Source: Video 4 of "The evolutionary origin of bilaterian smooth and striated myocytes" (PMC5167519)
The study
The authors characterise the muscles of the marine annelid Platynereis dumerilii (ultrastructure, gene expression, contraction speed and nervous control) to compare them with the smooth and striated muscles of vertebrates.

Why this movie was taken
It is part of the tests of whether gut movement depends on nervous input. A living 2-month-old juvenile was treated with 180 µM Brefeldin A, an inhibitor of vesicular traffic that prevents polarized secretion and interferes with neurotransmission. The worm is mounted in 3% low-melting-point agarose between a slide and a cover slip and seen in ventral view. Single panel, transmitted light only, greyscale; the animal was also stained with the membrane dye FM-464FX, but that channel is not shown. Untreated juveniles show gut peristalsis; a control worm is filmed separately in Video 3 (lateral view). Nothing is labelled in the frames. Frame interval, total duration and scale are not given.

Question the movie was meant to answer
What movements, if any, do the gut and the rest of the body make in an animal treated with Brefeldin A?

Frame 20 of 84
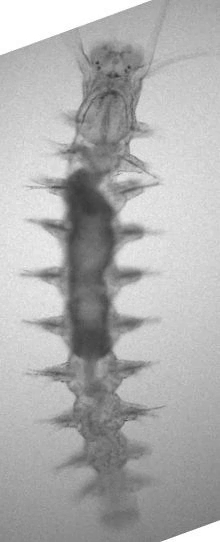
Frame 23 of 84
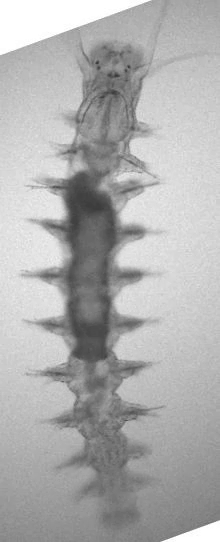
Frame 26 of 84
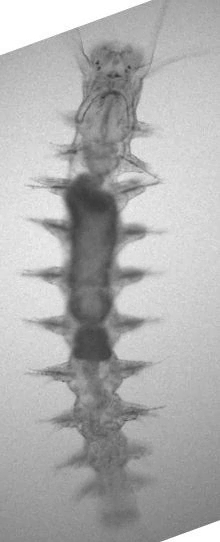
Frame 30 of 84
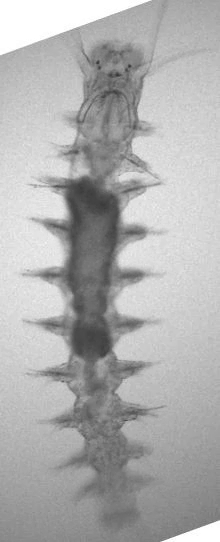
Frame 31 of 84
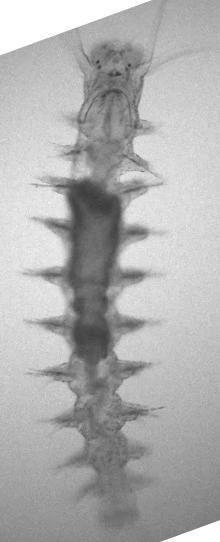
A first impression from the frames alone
Some hind-end rings seem to die out before reaching the front, in a pattern like two arrivals for every three launches. Seen: rings leave the hind midgut roughly every 7 to 12 frames, yet clear waists behind the dense front appear only at about frames 21, 43, 51, 75 and 81. With the roughly twenty-frame travel time, these match rings 1, 3, 4, 6 and 7. Rings 2 and 5 should arrive near frames 31 and 62. The anterior flanks are not ringed at frames 29-33 or 61-64, and a shallow waist at frame 59 is gone by frame 61. Inference: anterior muscle may be refractory or weakly coupled, so conduction fails intermittently; alternatively, every third ring is too weak to indent a full tube. Failure of ring 2 coincides with the anterior retraction, but failure of ring 5 does not, so retraction alone does not explain it. The earlier notes treat waves as simply reaching the front and do not report this dropout. Only two missing waves are seen, so the 2:3 pattern is tentative.

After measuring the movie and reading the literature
Some gut waves stop short of the front
In one marine worm given a drug that interferes with nerve signalling, rings of gut contraction run from tail to head, but two of the eight traced, only one of them free of other body movement, vanish about a quarter of the way behind the front of the midgut while the other six go on.

What cannot be settled comes first. The movie has no calcium or voltage signal, no time scale and too few waves, so neither the cause of the losses nor an every-third rule can be tested here.

In this one Brefeldin-A-treated juvenile, contraction rings run from the hind midgut towards the head. Two of eight traced rings, B and E, are lost early, as the first reader suspected. The other six reach y=221, at frames 8, 21, 42, 51, 73 and 81. At y=214-222 the lost rings measure 0.2-0.5 px and the conducted ones 3.0-8.5 px in four measures.

E is the clean case. Its waist is plain at frames 58-59, gone by 61, and absent on both flanks beyond the stop. B is weaker evidence: the gut was shifting sideways, and the left flank alone still shows a bump of about 3 px. In the row traces this bump appears in all rows at once, unlike a travelling ring, but a one-sided remnant is possible.

The lost rings were not weak beforehand: at y=240-250 they match their neighbours, and their travel time to y=253 is ordinary. A simple refractory period does not explain E, which would have come about 14 frames after D, while D and G passed 9 frames after theirs. For B it remains possible. Fullness of the tube does not separate E from F, since the front was equally wide for both.

Some local failure of conduction or excitation is therefore the likeliest cause, by inference. A tidy frequency-step or Wenckebach pattern is not established. The second ring of a pair is shallower at y=214-222 in two of three pairs, but the order reverses at y=228-232, and delays just past the zone are flat. Conducted rings C and D also fade farther forward, so reach varies between rings. Two losses three apart have a chance probability of 5/28.

The control worm has partial waves too: three of four hind-end waves fade mid-gut at three thresholds, and one goes on. Incomplete propagation is thus not peculiar to the drug, on one animal each.

The paper measures speed, frequency and recurrence and calls these waves constant. Its Figure 5G Brefeldin kymograph nevertheless shows about four short, unarrowed stripes, so partial waves appear to be plotted without comment.

The nearest known result is wave loss at points of low coupling in the small intestine, seen in mouse even with nerves blocked. What is left as new is a measured case in an annelid: modest, and resting mainly on one clean loss.

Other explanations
1. Failing rings launched weak. For: none. Against: B and E are the two deepest at y=277 (12.3 and 11.8; others 8.8-9.9), although B may be inflated by the sideways shift; both ordinary or deep at y=240-250. 4%.

2. Simple refractoriness. For: B would arrive about 10 frames after A, and the wall was not relaxed ahead of it (0.3 px above median narrowing). Against: E would arrive about 14 frames after D, onto a relaxed wall, yet D and G pass 9 frames after C and F. 7%; slow cumulative fatigue not excluded.

3. Mechanical: a full front tube, or anterior retraction, resists or hides the ring. For: B overlaps the retraction; all rings get shallower towards the front. Against: no retraction at E, and F passes with the same pre-arrival width as E (52.4 px both). 17%.

4. Measurement artefact. For: B's left-flank bump and spoiled rows at y=226-234. Against: E clean on both flanks and by eye. 5%.

5. Collision with a tailward wave. For: front-started waves in the control. Against: none seen in Video 4. 2%.

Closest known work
Nearest: PMC7494877 (opened in passages), small intestine. At points of low coupling, every few waves end as a dislocation, with amplitude waning beforehand. Same: some waves in a regular train stop while neighbours pass. Differs: annelid, forward-running waves, two losses only, waning not consistent here.
PMC4740389 (opened in passages): model and mouse intestine; local reduction of coupling gives dislocations, seen also with lidocaine blocking the enteric nerves. So wave loss without nerve activity is already known in a vertebrate.
PMC4307165 (opened in passages): MIP raises Platynereis gut peristalsis; no wave loss in the passages seen.
PMC8874353 (opened in passages): chick gut wave origins; no match on wave endings.
PMC2933646 (opened in passages): Drosophila midgut; no wave loss seen.
PMC5167519: source paper, above.
Left as new: a measured description of early wave loss in an annelid midgut, in one treated animal, with partial waves in one control. Searches found nothing closer.

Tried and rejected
Single-threshold width plot: spoiled by parapodia near y=225, 270, 290, replaced by flank-band displacement. Optical flow: dominated by whole-frame jitter. Launch interval: at y=325 peaks are 4, 15, 27, 36, 46, 54, 64, 71; intervals before B (11) and E (10) are ordinary. Waning before loss: present at y=214-222 but reversed at 228-232, so withdrawn as main evidence. Delay: y=277 to 253 rises C 2 to D 4 and F 3 to G 5 frames, but E, B and A are all 4, and y=253 to 229 is flat; not decisive. A sharply fixed stopping site: not shown. A check was a failed script, rerun as a check.

